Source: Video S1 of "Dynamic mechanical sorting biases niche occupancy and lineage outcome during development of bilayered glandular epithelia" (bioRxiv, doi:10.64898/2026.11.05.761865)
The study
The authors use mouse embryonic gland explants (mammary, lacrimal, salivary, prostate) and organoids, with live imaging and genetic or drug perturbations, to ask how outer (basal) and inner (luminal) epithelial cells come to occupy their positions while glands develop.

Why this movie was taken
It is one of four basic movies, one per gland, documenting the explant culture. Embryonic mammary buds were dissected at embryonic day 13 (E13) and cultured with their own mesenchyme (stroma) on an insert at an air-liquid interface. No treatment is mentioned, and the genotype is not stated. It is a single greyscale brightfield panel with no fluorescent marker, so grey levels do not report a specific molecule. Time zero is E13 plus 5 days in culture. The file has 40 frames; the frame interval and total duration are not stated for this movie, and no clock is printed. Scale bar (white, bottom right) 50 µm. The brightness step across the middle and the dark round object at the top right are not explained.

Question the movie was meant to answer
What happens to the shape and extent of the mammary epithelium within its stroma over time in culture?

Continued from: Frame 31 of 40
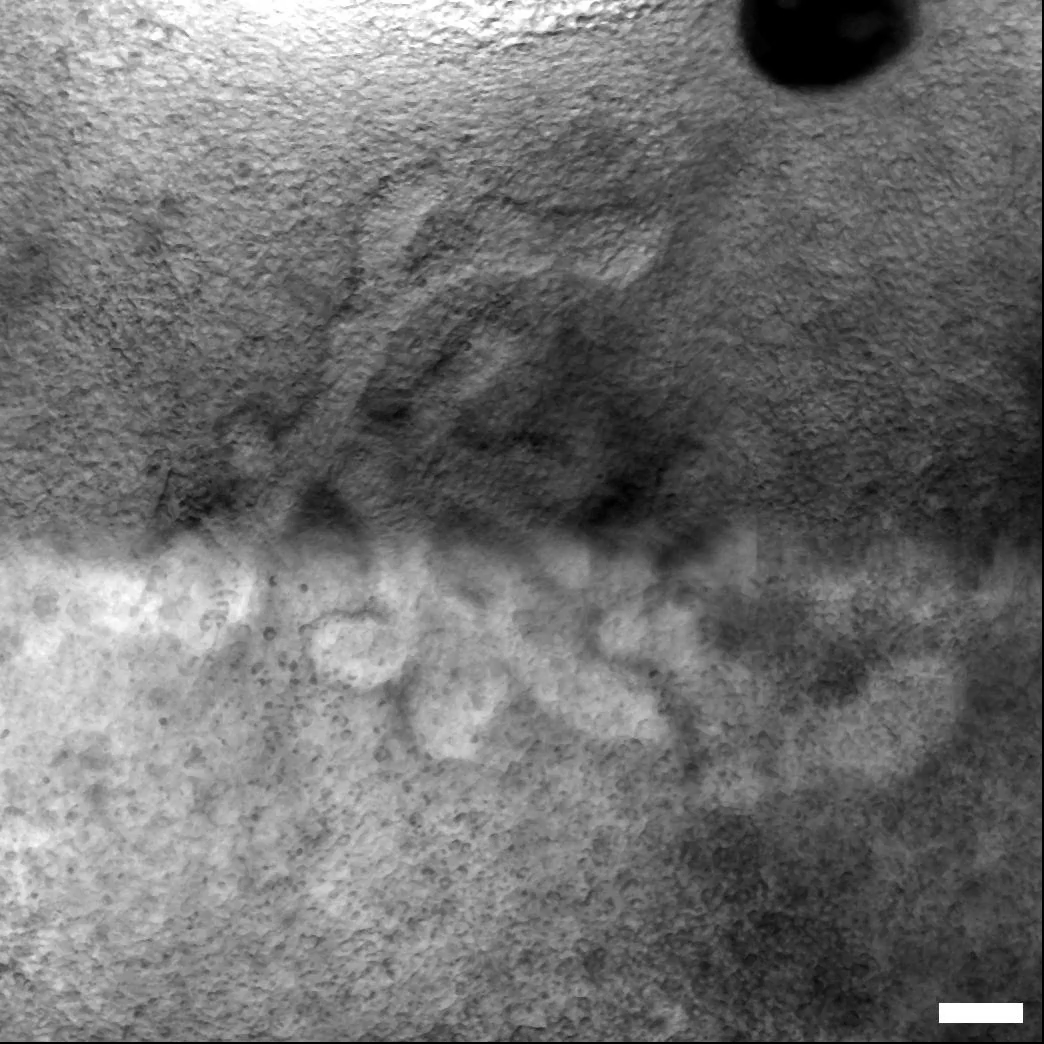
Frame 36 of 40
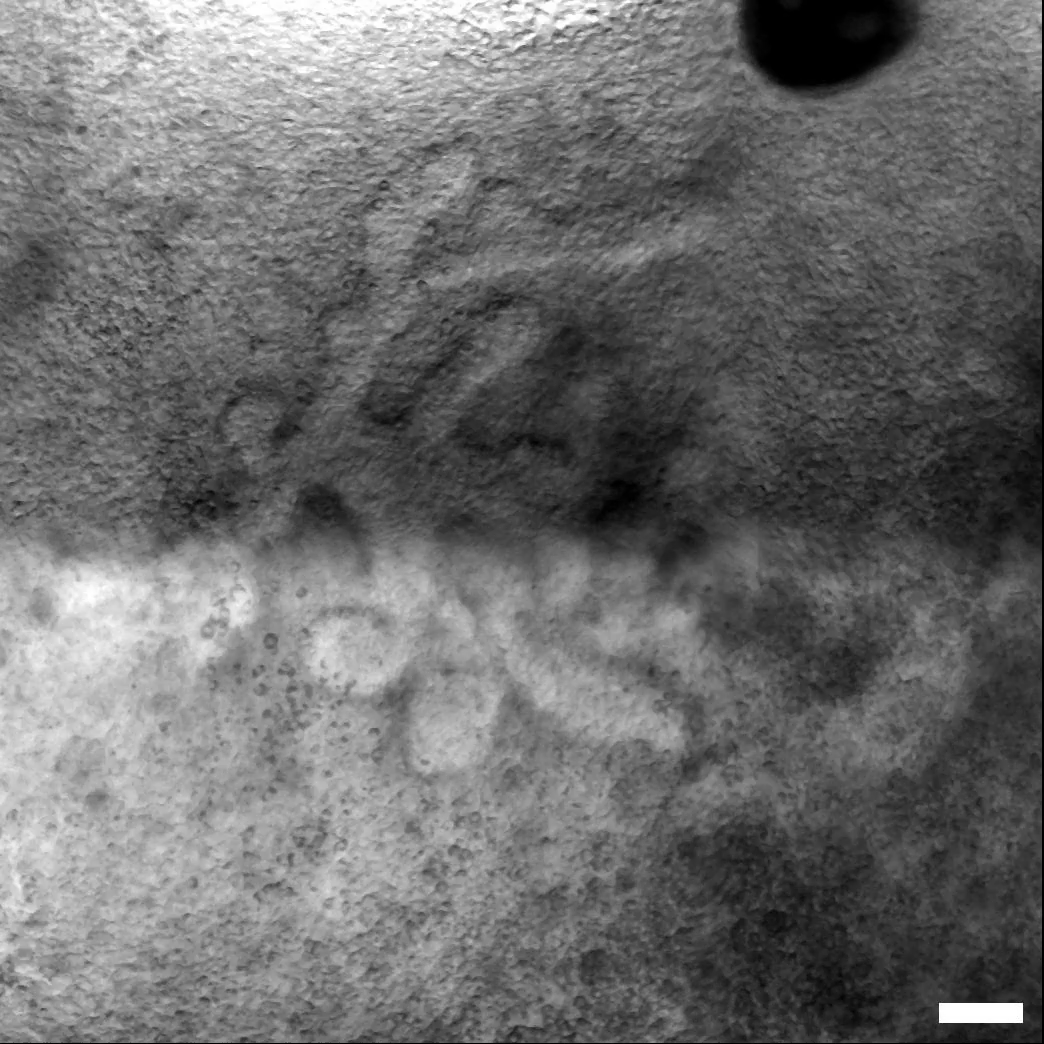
The opposite arm has resumed elongating, so its slowdown was neither a lasting arrest nor the start of a visible split. Its flattened end draws out into a narrower finger over successive frames, gaining about 30-35 µm. Cell rearrangement along the duct axis could lengthen and thin it together, but part of its width may have left focus.

Its side branch also changes from a swollen bud to a slimmer finger, advancing about 20-25 µm. The short duct from the trunk edge lengthens by about 15 µm, and the small trunk bud enlarges and rounds, supporting real outgrowth there.

Elsewhere growth is slower. The leading lobe gains about 10 µm and the middle lobe only about 6 µm, of which roughly 3 µm is matched by the surrounding stroma shifting outward; the rear lobe changes little. The outer branch's curved end is now too indistinct to measure reliably. The bud behind it spreads toward the tip of the leading lobe, leaving a narrow dark seam of stroma and no visible fusion.

The round bodies beside the rear lobe persist, and individual ones swell: one that was about 6 µm across twenty frames ago is now 9 µm and ring-like. Slow swelling without loss favours lipid droplets in fat precursors over dying cells, though neither is labelled and focus could add to it.

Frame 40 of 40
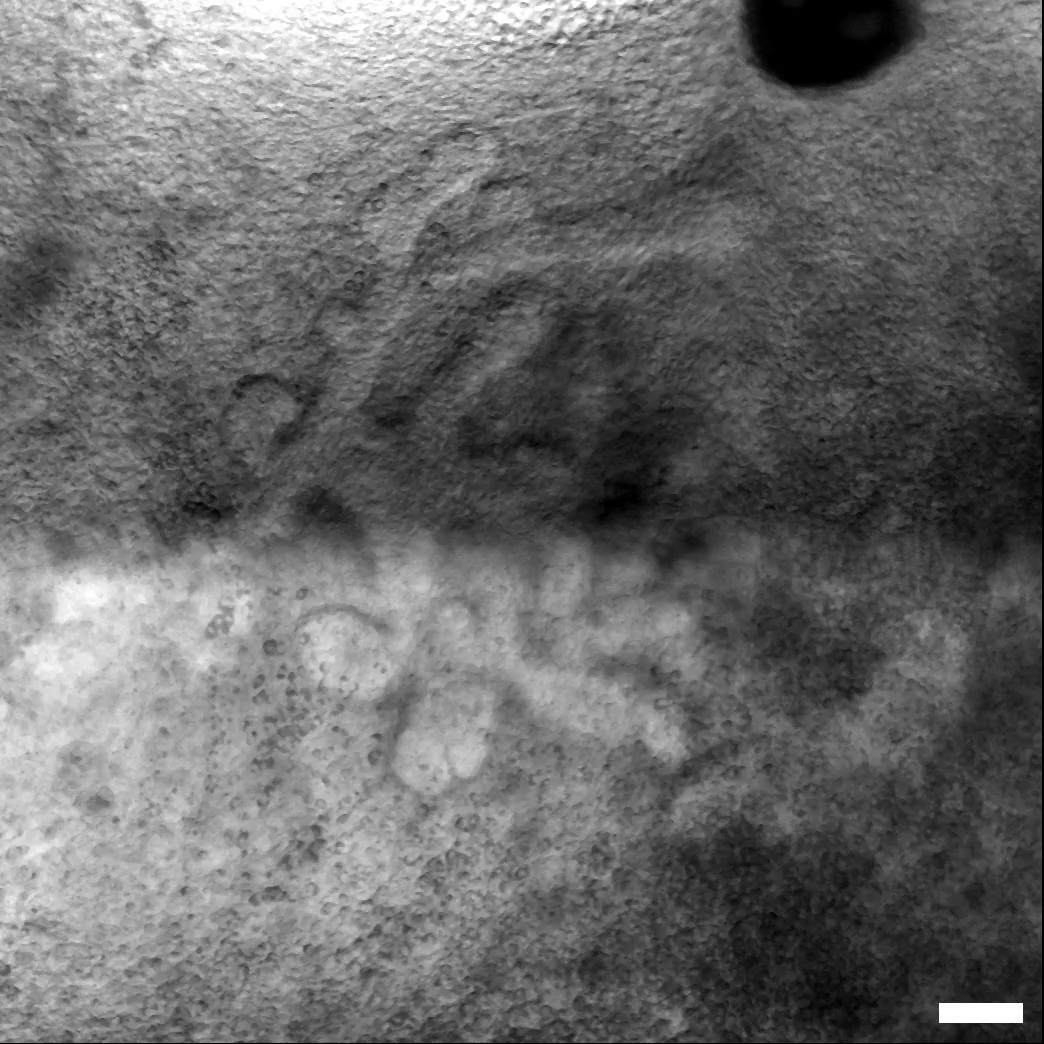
The middle lobe, itself a product of the earlier split, now divides again, and this is the movie's clearest tip bifurcation. Its blunt front shows a faint crease three frames before the end; one frame later the crease is already a sharp line about 18 µm deep, and by the last frame it is a cleft of about 20 µm between two rounded daughter tips, roughly 30 and 22 µm wide. The lobe advances about 10 µm meanwhile. Probably epithelium on both sides bulges into the stroma while the midline is held back, but the suddenness means that two tips overlapping in depth, or a change in focus, could have revealed an older cleft.

The opposite arm gains about 15 µm, and the small trunk bud becomes a clearer dome and extends roughly 10 µm. The leading lobe narrows slightly and advances little, still separated by a dark seam from the outer branch's buds. The stromal round bodies persist, and some crowd together without an obvious surge in number.

Overall, the rudiment has expanded by combining end elongation, repeated splitting and much flank budding around a trunk whose axis stays put but whose edges have sprouted new ducts. Basal and luminal positions remain unresolved without markers.

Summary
This embryonic mammary epithelium grows as a branched rudiment inside its own mesenchyme. Growth is probably driven by stromal signals such as FGF10, with cell migration, proliferation and rearrangement at the ends, but none was resolved here. The movie starts at E13 plus 5 days; later times can only be given as frames. From frames 1 to 16, existing ends, including a short lateral arm, advanced and turned while the trunk axis barely moved. From about frames 11 to 21, the wide tip formed clefts and became three lobes, and the opposite arm made a side bud. A knob on the trunk edge, faintly visible from frame 1, rounded by frame 11 and drew out from about frame 18 into a finger beside the opposite arm. By frame 26, the outer branch carried a bud behind its end and a pair of buds at its inner base, and another bud stood beside the trunk. The opposite arm slowed near frame 31, then resumed as a narrower finger, advancing roughly 200 µm over the movie. By frames 38 to 40 the middle lobe had probably bifurcated, and the trunk bud had become a dome.

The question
The movie answers this partly. The mammary epithelium clearly extends into its stroma and becomes more branched, from about five ends at frame 1 to roughly a dozen at frame 40. Frames 1, 11 and 21 show the ends elongating and the wide tip becoming three lobes; frames 21 to 40 show the opposite arm, its side branch and the trunk-edge duct lengthening; frame 38 shows the cleft in the middle lobe. Growth is uneven. The trunk keeps its position but sprouts new ducts. The stroma beside the lobes itself shifts outward by about 3 µm every five frames, so a minor part of the slow late advance there could be carried by the tissue. Total area, volume and growth rate cannot be given, because ducts leave focus, the trunk crosses the brightness step, and the frame interval is unknown. One unmarked explant also cannot show how typical this is, or where basal and luminal cells lie.

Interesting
First, one rudiment combines tip clefting with budding behind tips and along flanks, and flank buds are at least as common as splits. Other mammary explants also form over 60% of their branches laterally, a mode set by the epithelium rather than the mesenchyme [PMC10959526]. The mixture is fairly certain here, its control unknown. Three-dimensional imaging of membrane-labelled epithelium with a cell-cycle reporter and laminin staining, followed by FGF or myosin inhibition, could test this.

Second, the leading lobe comes to lie against the outer branch's buds, across a narrow dark seam, without visible fusion. Basement membrane, intervening stroma or inhibitory signals such as TGF-β could keep them apart, but the ends may simply lie at different depths. Confidence in true avoidance is low. Depth-resolved imaging with and without TGF-β receptor inhibition would help.

Third, round bodies are already scattered beside the rear lobe by frame 26, become more numerous there and in the stroma ahead of the lobes, and persist to the end; some also lie near the opposite arm by frames 36 to 40. One followed from frame 16 to 40 swelled from about 6 to 9 µm and became ring-like. Growth and persistence favour lipid droplets in maturing fat precursors over dying cells, but focus could contribute and the identity is unproven. Neutral-lipid dye, perilipin and cleaved caspase-3 staining would distinguish these.

